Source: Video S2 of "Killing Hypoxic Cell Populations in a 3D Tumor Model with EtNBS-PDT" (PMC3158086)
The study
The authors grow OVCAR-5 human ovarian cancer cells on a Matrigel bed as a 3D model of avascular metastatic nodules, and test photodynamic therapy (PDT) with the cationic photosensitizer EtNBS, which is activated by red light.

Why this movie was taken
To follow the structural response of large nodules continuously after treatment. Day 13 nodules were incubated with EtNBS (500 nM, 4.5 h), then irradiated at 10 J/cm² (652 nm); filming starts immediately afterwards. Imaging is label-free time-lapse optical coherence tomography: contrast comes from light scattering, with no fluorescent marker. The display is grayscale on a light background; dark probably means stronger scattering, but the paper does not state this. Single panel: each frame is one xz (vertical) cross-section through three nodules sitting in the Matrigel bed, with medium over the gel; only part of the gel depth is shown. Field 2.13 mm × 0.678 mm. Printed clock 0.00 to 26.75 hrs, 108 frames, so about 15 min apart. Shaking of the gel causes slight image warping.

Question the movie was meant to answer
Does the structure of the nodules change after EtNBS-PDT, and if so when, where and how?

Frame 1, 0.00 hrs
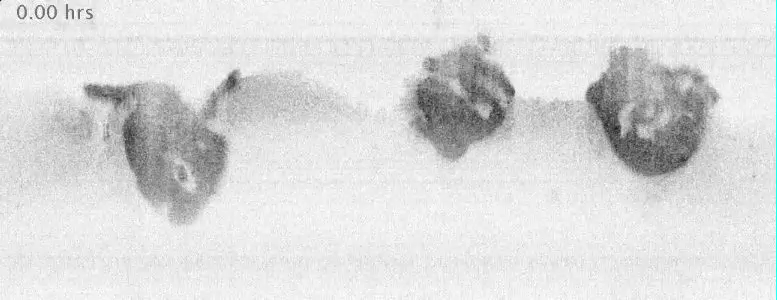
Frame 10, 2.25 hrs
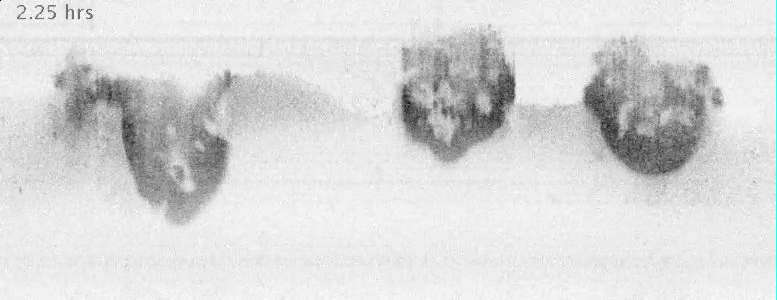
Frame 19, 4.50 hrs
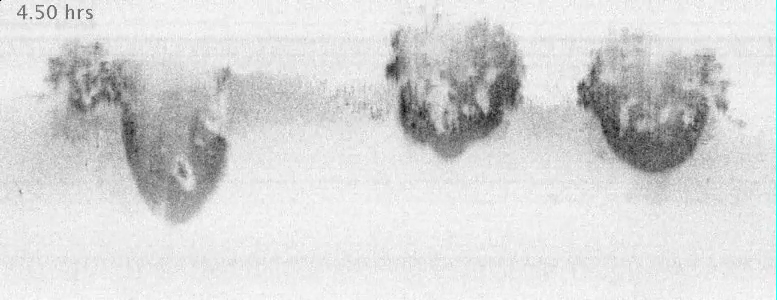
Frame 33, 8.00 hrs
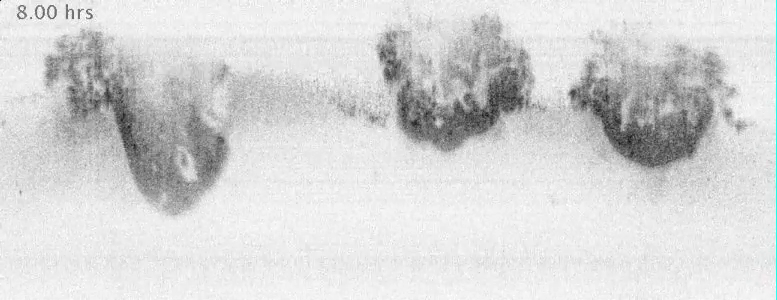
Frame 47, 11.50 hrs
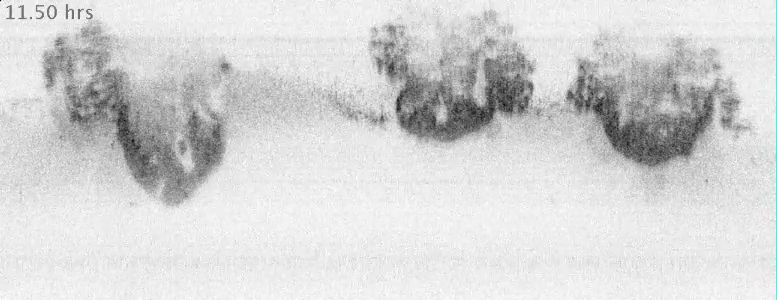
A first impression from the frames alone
Rapid hollowing in one nodule only, starting in the core beside a pre-existing slit. Seen: the middle nodule already has an oblique pale slit under its cap at 0.00 h. By 0.75 h the slit has widened and small pockets lie below it, and by 2.25 h they form a ragged cavity while flanks and base still scatter strongly. The other two nodules, in the same dish with the same dye and light, do not hollow this way. Known: EtNBS is lysosomal in other work and the background dose was uniform. Inference: the fast phase may depend on local architecture (a flaw letting medium in, or an already necrotic, poorly adherent core) rather than on dose alone. A core with high dye or low antioxidant reserve is an alternative. Outside-in dye entry alone would not predict core-first failure.

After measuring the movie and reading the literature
One of three treated tumour nodules hollows early
In the first two hours after light treatment, one of three tumour nodules opens pale pockets deep inside while its outline swells, whereas the two neighbours change mainly at their edges; in the plane filmed, the first pockets appear apart from a slit that was already there.

The cause of this event cannot be tested with the material available: there is one OCT movie, one plane, three nodules, no frame before treatment and no untreated OCT control. What can be checked is the event itself.

It is real, in one of three nodules. The middle nodule's initially solid tissue falls from 113 to 93 grey units of darkness by 2 h, while left and right do not fall (94 to 96, 113 to 114). Its largest window loss, 45.9 units, compares with a maximum of 6.3 in its neighbours. It begins deep: at 0.5 h, 27% of pixels more than 75 um inside have changed, against 3% just outside the outline. At 2.25 h the neighbours show the reverse, 5% inside against 18% outside on the left and 5.5% against 12.5% on the right, the latter a modest lead. Background, base tip and round lumen argue against artefact or drift.

The hollowing nodule also swells. Its outline grows 25-28% by 2.25 h whichever threshold is used, against at most 8% for the others, and its lumen rises about 21 um while the base tip stays level. Summed darkness rises rather than falls. This suits loosening and outward displacement of cells better than plain dissolution, but display grey is not mass.

The first reader's slit story is weakened. The slit brightens slightly at frame 2, then fades as pockets open about 25 um below it across dark tissue. The barrier persists to 1.25 h and collapses by 1.5-1.75 h, so the slit may join the cavity but does not visibly start it. A link outside the plane is possible.

Core-first failure itself is the paper's claim: dye concentrates in acidic, hypoxic cores, and nodules are said to burst from inside within five hours. The paper does not say that its own movie shows early internal bursting in only one of three nodules; Figure 6 shows it at 4 h without comment. Later, lumens in the neighbours also enlarge, so the difference is in speed and onset.

Variation between nodules after PDT in this model, with a threshold explanation, is already printed (PMC4888651). I score this a new case of a known kind. Core-concentrated damage crossing a threshold sooner in one nodule is the best reading; swelling of tiny existing gaps, which are visible in nodules not treated with light, is the main rival. Pre-treatment 3D OCT of many nodules, with dye and hypoxia maps and untreated controls, would decide.

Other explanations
1. Swelling or opening of small pre-existing lumens or a loose, possibly already necrotic core (about 25%; may act together with the best reading). For: nodules not treated with light have many gaps inside (Fig 2A-C; Fig 1C-D), and the left lumen grows later. Against: the core looks uniform at frames 1-2, though gaps below resolution would be missed.
2. Medium entering through the pre-existing slit (about 10%). For: slit in the same nodule, slight brightening at frame 2, joined with the cavity by 1.5-1.75 h. Against: 25 um of dark tissue between them at first while the slit fades; visible pockets or a lumen in the other two nodules did not lead to fast hollowing. A link outside the plane is possible.
3. Plane shift or display/attenuation artefact (about 5%). For: single plane, gel shaking acknowledged by the authors. Against: stable background, neighbours, base tip and round lumen.
4. Breakup from handling or from dye alone (about 5%). No OCT control. Fig 5A and Fig 8 show only mild loss of viability with dye alone and none with light alone, and untreated nodules in Fig 3A are compact, but these do not measure hollowing.

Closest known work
PMC3158086 (source, opened): same movie, inside-out rupture; does not report that early bursting from inside is seen in only one of its three nodules. PMC4888651 (opened): OCT of 3D ovarian cultures; says PDT response is heterogeneous from nodule to nodule, matching known outcomes in this model, proposes a damage threshold and cites 'unpacking' of spheroids by EtNBS-OH PDT. Left as new: only the timing and depth of one nodule's hollowing, and its early separation from a visible slit. PMC5043181 (opened in passages): EtNBS in PLGA particles spreads through OVCAR5 spheroids; no OCT structure in passages read. PMC8606131, PMC10505213 (abstracts only): dynamic OCT of drug-treated spheroids. Search limited to open PMC; earlier EtNBS-OH paper not found there.

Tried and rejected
Slit as the first source of the cavity: not supported in this plane, though the two join later. Lasting separation of slit and cavity: dropped, since a check contradicts a check. Display or illumination change: rejected. Whole-field or middle-nodule drift: rejected; a first registration script failed. Hollowing exclusive to the middle nodule at all times: rejected. Nodule size as cause: the middle nodule is smallest in section (60k v 83k and 84k um2), opposite to the weak trend in Fig 5D, but n = 1, so no claim.

